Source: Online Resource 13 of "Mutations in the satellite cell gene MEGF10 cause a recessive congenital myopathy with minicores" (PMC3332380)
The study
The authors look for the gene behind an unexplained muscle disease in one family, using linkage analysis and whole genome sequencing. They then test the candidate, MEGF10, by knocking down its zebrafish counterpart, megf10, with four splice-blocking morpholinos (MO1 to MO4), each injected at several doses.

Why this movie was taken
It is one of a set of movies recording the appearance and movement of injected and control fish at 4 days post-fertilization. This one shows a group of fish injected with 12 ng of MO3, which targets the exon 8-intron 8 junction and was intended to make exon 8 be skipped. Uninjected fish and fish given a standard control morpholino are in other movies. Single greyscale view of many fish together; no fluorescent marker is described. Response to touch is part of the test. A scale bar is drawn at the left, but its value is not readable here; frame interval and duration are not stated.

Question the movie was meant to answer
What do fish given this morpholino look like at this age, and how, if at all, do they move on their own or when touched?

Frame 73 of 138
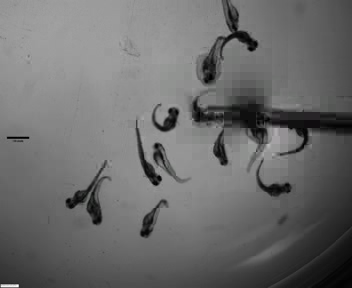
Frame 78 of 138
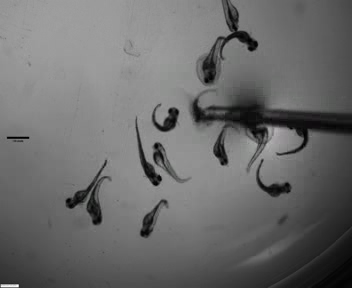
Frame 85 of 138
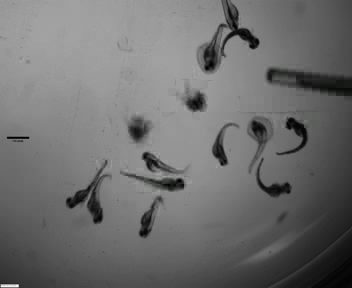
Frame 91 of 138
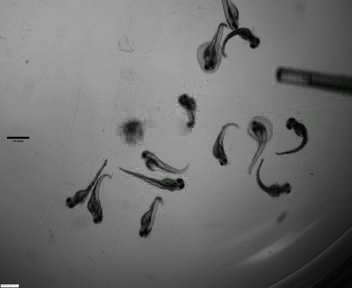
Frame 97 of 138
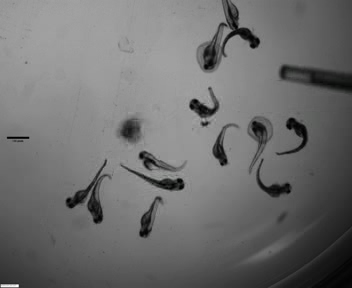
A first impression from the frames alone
The tightly bent larva ahead of the probe has the longest turning bout, outlasting the stimulus. Seen: the coiled larva is crisp while the probe lies over its neighbour (73-78), smeared around nearly the same place in every new picture from about 79 to 100, and sharp by 103. The probe has already withdrawn during most of this. The central larva, which the probe seemed to cover, becomes sharp earlier. Established: larval swim bouts are normally brief and end on their own. Inference: the motor drive may end late, as in hyperexcitability or a seizure-like discharge, or several short bouts may run together between sparse pictures. Sustained contraction argues against simple weakness in this animal.

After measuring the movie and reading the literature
Coiled fish spins in place after poking
One tightly curled fish (1 of the 4 that moved in one poking event) spins on the spot for four pictures and stops last; the movement is real, but the authors already describe such spinning, and whether it lasts abnormally long cannot be tested with these movies.

What cannot be tested comes first: these movies have no known frame rate, no calibrated touch, no complete control bout and no nerve recording. Whether any bout is abnormally long is therefore open.

The observation itself holds, for one larva in one event. When the probe is pushed into a group given 12 ng of MO3, four larvae move. The tightly coiled one spins on the spot and stops last. A new picture comes only every sixth frame, so the spin covers four pictures. Its edge strength falls from about 46-49 to 15-24 and returns to 47 at frame 103. The smear fits the same coil turned through most of a circle per picture. The probe has withdrawn by then, and the central larva is sharp one picture earlier.

The movement is very probably active. I first took the neighbours to be still; a better test shows that they turn by up to about 5 degrees a picture while the coil spins, and stop when it stops. That is far too slow to account for the coil, and suggests that the coil stirs the water. No loose particle beside it could be followed.

In-place turning is seen in 3 of 5 other movies, all single fish given MO1 or MO2. Long runs are mixed: at least 12 blurred pictures with debris at rest in OR12, four in OR10, single pictures in OR11. OR12 counts against an all-ordinary account, since that fish is active for long with no probe in the pictures viewed. In the MO4 group a gently curved larva seems to swim along for about four pictures, so four pictures is not special to the coil. The one control fish opened swims straight out of view.

From the control's trace and 20-40 Hz tail beats at this age, I infer roughly 0.5-1.2 s for the coil's bout. The simplest account, at about 75%, is an evoked bout, or several short ones, in a body with a fixed bend, so that tail beats give rotation instead of travel. Prolonged drive is left at about 10%. The first reader is right that this larva can contract vigorously; a partial muscle defect allows that.

The authors describe this spinning in the caption of this movie and count rotation as abnormal in Fig. 3a. Their muscle images, in Fig. 4 and Online Resource 15, are of MO1 and MO2, not MO3. The nearest outside case is circling of curved manganese-treated larvae. Only the four-picture duration in one larva is unreported.

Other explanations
1. Passive rotation by stirred water: about 4%. Partly against me: the neighbours do turn by up to about 5 degrees a picture while the coil spins. That is some 50 times or more slower than the coil, and stops when it stops, so the coil more likely moves the water. No loose particle next to the coil could be followed: specks found are 40 px or more away and may be stuck to the dish. Flow may still have triggered the bout.
2. Codec smear or defocus: about 2%. Neighbours are crisp in the same pictures.
3. Prolonged or seizure-like motor drive: about 10%. For: outlasts the probe and neighbours; OR12's long run. Against: quiet before and after; outlasts the central larva by only one picture. Untested without timing and nerve recordings.
4. Other remainder, including balance defect or morpholino toxicity causing the coil and circling: about 9%; untested.
Several short bouts merged by sampling is allowed within the best explanation; it cannot be separated here.

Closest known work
Nearest: PMC3332380 (source, opened). Same movie and same behaviour. Left as new: only that one larva's spin lasts four pictures and outlasts its neighbours' movement.
PMC4213728 (opened in passages): manganese-treated curved larvae swim in circles on stimulation; longer one-sided bends and longer motor bursts, unchanged number of bursts per episode. Same: curved, circling. Differs: chemical cause, real timing, nerve recordings.
PMC7029186 (opened in passages): 20-40 Hz body oscillation at 4 dpf; used for the clock, not a match.
PMC4925712 (opened in passages): review of glycinergic and muscle mutants with abnormal touch responses; the passages read describe no sustained spinning of a fixed coil.
PMC2631153 (search opening only): myotubularin morphants with impaired motor function.

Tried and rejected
Codec smear or defocus: rejected. Passive stirring: unlikely, but not by the phase-correlation shifts of a check, which miss rotation (they gave only about 3 px for the straight larva's large turn); the orientation test of a check replaces them and shows slow turning of neighbours. My earlier wording that neighbours were still, and that other treated fish in general move much longer, is withdrawn: strictly the latter holds in 1 of 3 single morphants (OR12). The 16-picture run there is cut to 12, because debris also moves in the early pictures. The blur score leaves 8 pictures unscored in OR11 and 16 in OR8, mostly with the probe over the fish or no fish in view. Frame rate: not recoverable. A sixth movie folder was listed and its frame differences printed by a loop; not used.

